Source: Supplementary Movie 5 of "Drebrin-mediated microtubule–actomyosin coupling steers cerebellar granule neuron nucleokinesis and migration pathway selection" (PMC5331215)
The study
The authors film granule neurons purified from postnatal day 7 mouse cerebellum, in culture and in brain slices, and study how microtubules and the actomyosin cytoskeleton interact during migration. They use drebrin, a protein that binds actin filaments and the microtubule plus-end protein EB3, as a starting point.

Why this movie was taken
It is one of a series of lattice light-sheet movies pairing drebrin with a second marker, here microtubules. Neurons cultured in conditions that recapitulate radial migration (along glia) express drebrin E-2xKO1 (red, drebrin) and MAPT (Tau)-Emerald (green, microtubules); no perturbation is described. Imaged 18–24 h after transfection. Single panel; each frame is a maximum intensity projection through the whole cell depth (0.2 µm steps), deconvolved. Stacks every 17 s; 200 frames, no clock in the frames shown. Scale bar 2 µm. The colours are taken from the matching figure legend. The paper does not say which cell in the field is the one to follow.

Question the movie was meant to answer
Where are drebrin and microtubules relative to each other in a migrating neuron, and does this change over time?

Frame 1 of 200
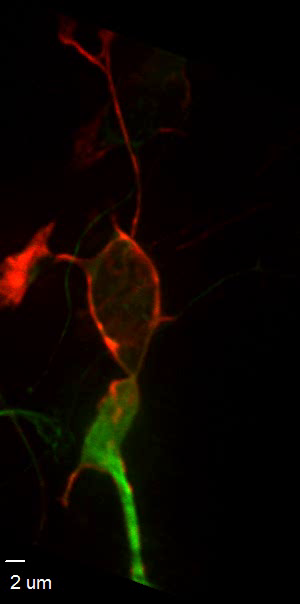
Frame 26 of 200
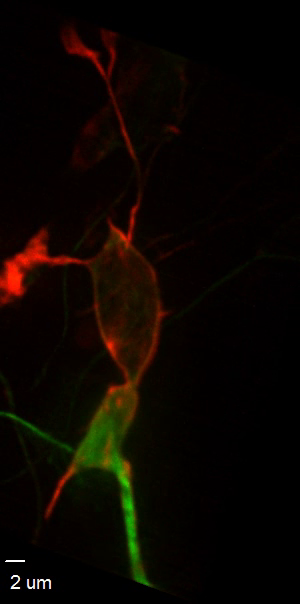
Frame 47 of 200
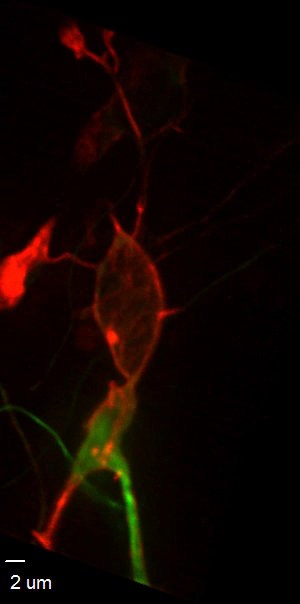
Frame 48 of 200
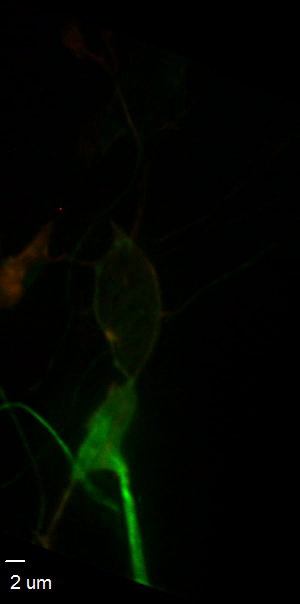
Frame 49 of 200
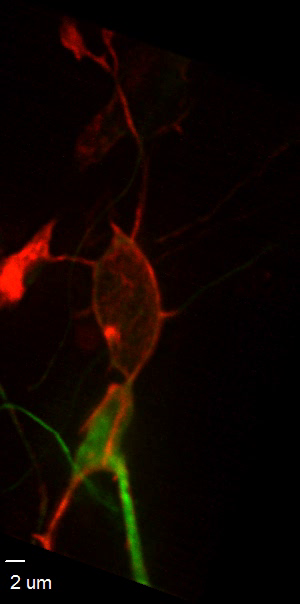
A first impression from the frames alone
Two drebrin sites on one flank stay fixed throughout the movie; the neck-corner site later anchors the cable. The frames show a drebrin spot at the swelling's soma-facing corner from frame 1. Bright drebrin recurs within about 1 µm of that place through the rest period, in the band at 148-150, and at the cable's anchor at 157-200. The flank spot, about 4 µm behind on the same side, is equally stationary. The rear of the dim interior moves 6-7 µm past both. The notes treat the cable anchor as new, but the site appears to predate the step by over 30 minutes. Inference: both are attachment points whose actin turns over, and the corner site is reused to build the cable. Pinning of this flank could also explain why the neck widens mainly on the opposite side. Somata sliding past adhesions is known in granule neurons; reuse of a pre-step site as a cable anchor would be new.

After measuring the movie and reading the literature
Actin cable ends at a long-fixed neck corner
In the one migrating neuron that shows it, a spot of the actin-binding protein drebrin stays at one corner of the neck for nearly an hour, and the bright cable that later crosses the opened neck usually ends at that corner, where a fainter version of the cable could already be seen.

First, what cannot be tested: there is no adhesion marker, no depth and no perturbation, and the key event is one step in one cell, absent as such from 0 of 4 other movies with a matching cable (none has one).

A granule neuron moves by swelling its leading process ahead of the cell body and then drawing the body into it. Here body and swelling are joined by a narrow neck, which opens from about frame 117.

The first reader saw two drebrin spots on the left side that never move: one on the body's flank, one at the swelling's corner beside the neck. Both are real. Background neurites drift by less than about 2 pixels. The corner peak lies within 1 µm of its median in 190 of 200 frames, and the flank spot wanders about 0.9 µm. Only these two and the branch fork stay bright both before and after the step, while a spur on the right moves about 3 µm. Traced freely, the late cable ends within 1 µm of the old corner in 27 of 44 frames and within 1.5 µm in 33. The left of the neck moves about 0.6 µm while the right moves 2.6-2.9 µm.

Two parts of the story change. The cell body has not slid past these sites: its rear ends behind the flank spot and the dim interior still stops at the cable. And the cable is not wholly new: a weaker rim already joins corner to neck at rest, 1.3 to 1.9 times the swelling's interior against 2.5 later. That rim is intermittent, with no excess over its nearest control around frames 41-80, and it does not grow steadily into the cable.

The simplest account is that the swelling's own rim is stretched and thickened as the neck opens to the right, with the left shoulder held. What holds it is inference. Projection may also make a sharp shoulder look bright, as the equally persistent fork suggests, and the display clips the brightest pixels.

Persistent drebrin near a neck corner appears in 2 of 4 other movies, but holds less well (29 of 57 and 26 of 37 frames within 1 µm). The source figure shows this cell without remark; its text proposes adhesions as contact points for the drebrin domain. The nearest paper shows the soma passing fixed JAM-C adhesions. What is left is a cable ending at an older corner in one cell: a modest new case of a known kind.

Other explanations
1. A pre-set adhesion on which a new cable is built (first reader). For: place persists and the cable usually ends there (27 of 44 frames within 1 µm); clipping of the corner in 9 of 9 frames 148-156. Against: rim partly there beforehand; 0 of 4 other movies; adhesion untested. About 12%.
2. Projection geometry: a sharp shoulder stacks cortex and looks bright, and the cable, on the near or far face, projects onto it. For: the third persistent place is the branch fork; one view only. Against: corner red 172-210 against right cortex 76-114 before the step, and this does not explain why the left side stays. About 23%.
3. Passive stillness: the front of the cell hardly moves before frame 117, so early fixity says little. Against as the whole story: the corner also holds while the right outline moves 2.6-2.9 µm. About 10%.
4. Drift, repeated frames or display scaling: rejected for positions; brightness trends remain unreliable because of clipping and rising red level.

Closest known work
Nearest: PMC4289176 (opened, targeted passages). JAM-C adhesions lie in the F-actin-rich proximal leading process and the soma moves past them; their dynamics need actomyosin. Same: fixed sites with proximal-process actomyosin in granule neurons. Differs: adhesion receptor, not drebrin; in this cell the soma rear has not passed the sites. Left as new: the late transverse drebrin cable ending at a corner already bright before the step, in 1 cell.
PMC5331215 (source, opened): adhesions suggested as contact points for the drebrin contractile domain; no corner or cable described.
PMC7490296 (review, opened in part): myosin II-dependent contraction centre in the proximal leading process during somal translocation; no site reuse.
PMC3062553 (opened in part): adhesion proteins with clathrin in the dilation ahead of the nucleus; concerns release of adhesions.
PMC4796365 (abstract only): actin around the nucleus in narrow constrictions, dendritic cells; a lead only.

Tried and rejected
Drift as the cause of fixity: rejected. Equal persistence of every bright outline point: rejected (right spur moves about 3 µm), though the fork also persists. '199 of 200 frames' as evidence of fixity: dropped, because the search box limited it; replaced by a check. Cable end agreeing to 0.1 µm: dropped, because the column was fixed; replaced by the free trace, 27 of 44 within 1 µm. First cable script failed. Automated rear-of-soma measures disagreed and failed late in other17, so only 'not past the flank spot' is used. Movie 3 flank spot: its track follows the soma (y 192 to 230), not counted. 'Hold roughly still' for the Movie 3 and 7 corners: narrowed after 29 of 57 and 26 of 37 frames.

